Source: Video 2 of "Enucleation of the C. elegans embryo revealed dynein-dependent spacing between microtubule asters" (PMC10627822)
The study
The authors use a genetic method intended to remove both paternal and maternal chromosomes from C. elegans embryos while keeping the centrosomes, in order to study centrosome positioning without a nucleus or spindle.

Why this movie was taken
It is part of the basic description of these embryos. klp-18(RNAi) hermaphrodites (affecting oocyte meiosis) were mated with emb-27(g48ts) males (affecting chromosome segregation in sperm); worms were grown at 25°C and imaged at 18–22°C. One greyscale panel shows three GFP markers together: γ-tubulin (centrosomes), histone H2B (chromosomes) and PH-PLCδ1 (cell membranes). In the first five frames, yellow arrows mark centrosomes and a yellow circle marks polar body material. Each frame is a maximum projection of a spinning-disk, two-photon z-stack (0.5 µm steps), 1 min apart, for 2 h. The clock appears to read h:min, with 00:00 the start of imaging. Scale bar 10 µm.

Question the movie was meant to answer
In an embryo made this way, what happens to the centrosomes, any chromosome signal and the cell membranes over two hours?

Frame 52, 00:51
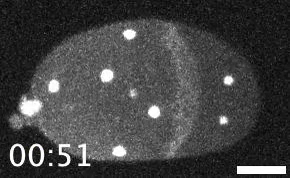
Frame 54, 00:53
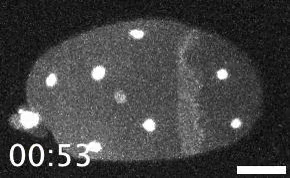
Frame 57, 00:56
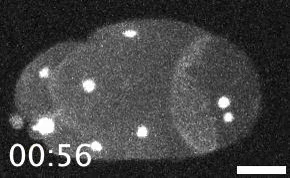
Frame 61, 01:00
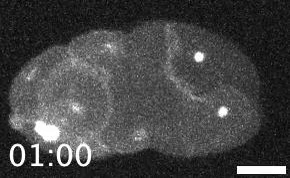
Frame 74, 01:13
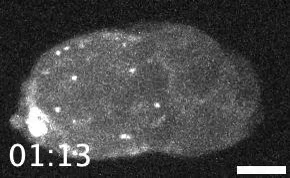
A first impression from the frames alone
A posterior centrosome keeps its late mitotic timing although its cytoplasm looks open to the anterior cell, which has already exited mitosis. Seen: by 01:00-01:01 the anterior γ-tubulin masses are faint and mottled, yet both posterior ones are compact and bright, dimming only from 01:02 and dispersing by about 01:07. In the same frames the sharp PH-PLCδ1 line no longer lies in front of both. It runs back between them to the posterior surface, so one centrosome sits in a region that looks continuous with, and as bright as, the anterior cytoplasm. Established: PLK-1 and CDK activity hold pericentriolar material together, and shared cytoplasm usually synchronises exit. Inference: either mitotic exit is local, with a polarity-derived gradient or centrosome-intrinsic timer outlasting the partition, or a sloping membrane is hidden in projection. Simple sharing of one cytoplasmic clock would not give a six-minute lag.

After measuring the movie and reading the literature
Late posterior centrosomes beneath an apparently tilted cell boundary
In one worm embryo made to lack chromosomes, the two rear centrosomes lost their coat about four minutes after the front ones, but they had already matured six to seven minutes late behind a boundary that looked complete, and its later apparent opening is probably, though not provably, a tilted membrane in a flattened image.

First the limit: whether the posterior centrosome's cytoplasm was open cannot be decided here, because only maximum projections of 61 or 71 planes exist and no dye was exchanged. The timing comes from one embryo.

The timing difference is real. In the third cycle four measurable anterior centrosomes stay above half their plateau until frames 58-60, and two of two posterior ones until frames 63-64. The lag is about four minutes, not six. It began earlier: anterior centrosomes re-matured at about frames 43-45 and posterior ones at 50-51, while a partition that looked complete spanned the embryo. In the previous cycle both ends matured together and the posterior one faded first. The rear therefore has no fixed slow timer; lateness appears after a posterior compartment forms.

The apparent opening has a simpler reading. From frame 54 the partition widens into a band whose rear edge sweeps over the lower centrosome. That region rises from 69 grey levels to 95, above anterior cytoplasm at about 79. Mixing cannot exceed the anterior value; a membrane lying face-on can. The lower centrosome fades with its upper sister, and a faint line lies in front of it from about frame 62. Video 4 shows a similar overlap followed by a straight boundary, with late, faint posterior spots; Video 9 shows a curled boundary; Video 7 does not.

Several results do not favour this. After frame 61 the region is as bright as anterior cytoplasm, as an open connection would make it. The front line is incomplete. The lag shrank from 6-7 to about 4 minutes. Neither posterior centrosome visibly regrew soon afterwards, which a small delay would predict, and some spots that moved into the rear at frames 75-92 kept anterior timing and were not fully traced. A late, partial opening therefore remains possible, and a posterior furrow may supply part of the line.

The source paper reports repeated duplication, impaired cytokinesis and a common cytoplasm in the second cycle. Its Fig 1D shows this third-cycle state without comment. Figs 1-3 were opened; Figs 4-6 and S1-S6 were not. The nearest paper opened describes the normal two-minute AB/P1 delay through PLK-1, cyclin B3 and a DNA checkpoint. What is left is a similar order in one embryo reported to lack chromosomes, cause untested. Local mitotic exit in shared cytoplasm is not supported.

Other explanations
1. A posterior furrow between the two sisters supplies part of the line (about 35% that it contributes; compatible with the tilt). For: the line lies between them at frames 60-62, 2-3 min before their half-fall, as the first-cycle furrow preceded its fall. Against: the edge begins with the band sweep at frame 54; a furrow alone does not make one side brighter.

2. Recent or partial opening, too late to mix (about 15%). For: equal brightness after frame 61, incomplete front line, shrinking lag. Against: membrane-bright band, sisters fading together. Needs no new mechanism.

3. Open cytoplasm with local exit from a polarity gradient or centrosome timer (about 8%). Against: lag arose before the opening; in cycle 2 the posterior faded first in 1 of 1 embryo measured, so there is no fixed late posterior timer. Not excluded without dye exchange.

4. Bleaching, focus or display artefact for the timing (<3%). Both ends share each projection, and posterior signal rises while anterior is stable.

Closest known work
Nearest opened: PMC7859328 (passages), review: AB divides about 2 min before P1, through a DNA replication checkpoint in P1 and preferential inheritance of PLK-1 and cyclin B3 by AB. Same: late posterior cell. Differs: nucleated embryos and a shorter lag. Left as new: a similar order of centrosome cycles in one embryo reported to lack chromosomes.
PMC5829501 (passages): PP2A-SUR-6 and cortical forces disassemble pericentriolar material, anterior and posterior measured separately. Differs: nucleated; not a test of shared cytoplasm.
PMC10627822 (source, opened): same embryo, timing not analysed.
Abstracts only, not opened: PMC7255879 (CYB-3 higher in AB than P1 and in EMS than P2), PMC4501849 (screen on sister-division asynchrony).

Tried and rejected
Nearest-neighbour tracking lost the upper posterior centrosome at frames 57-62; replaced by per-frame detection. Brightness as a general test of continuity rejected, since overlap and mixing give the same maximum; only the interval brighter than anterior (frames 56-59) discriminates. Regrowth as a test of separation was inconclusive: no assignable posterior regrowth until about frame 120, a one-frame spot at frame 70, and untraced spots at x 170-233. V4 lag was not expressed in minutes: duplicated video frames and crowded spots. Searches for shared-cytoplasm asynchrony in this embryo found no closer paper, which is not proof of absence.

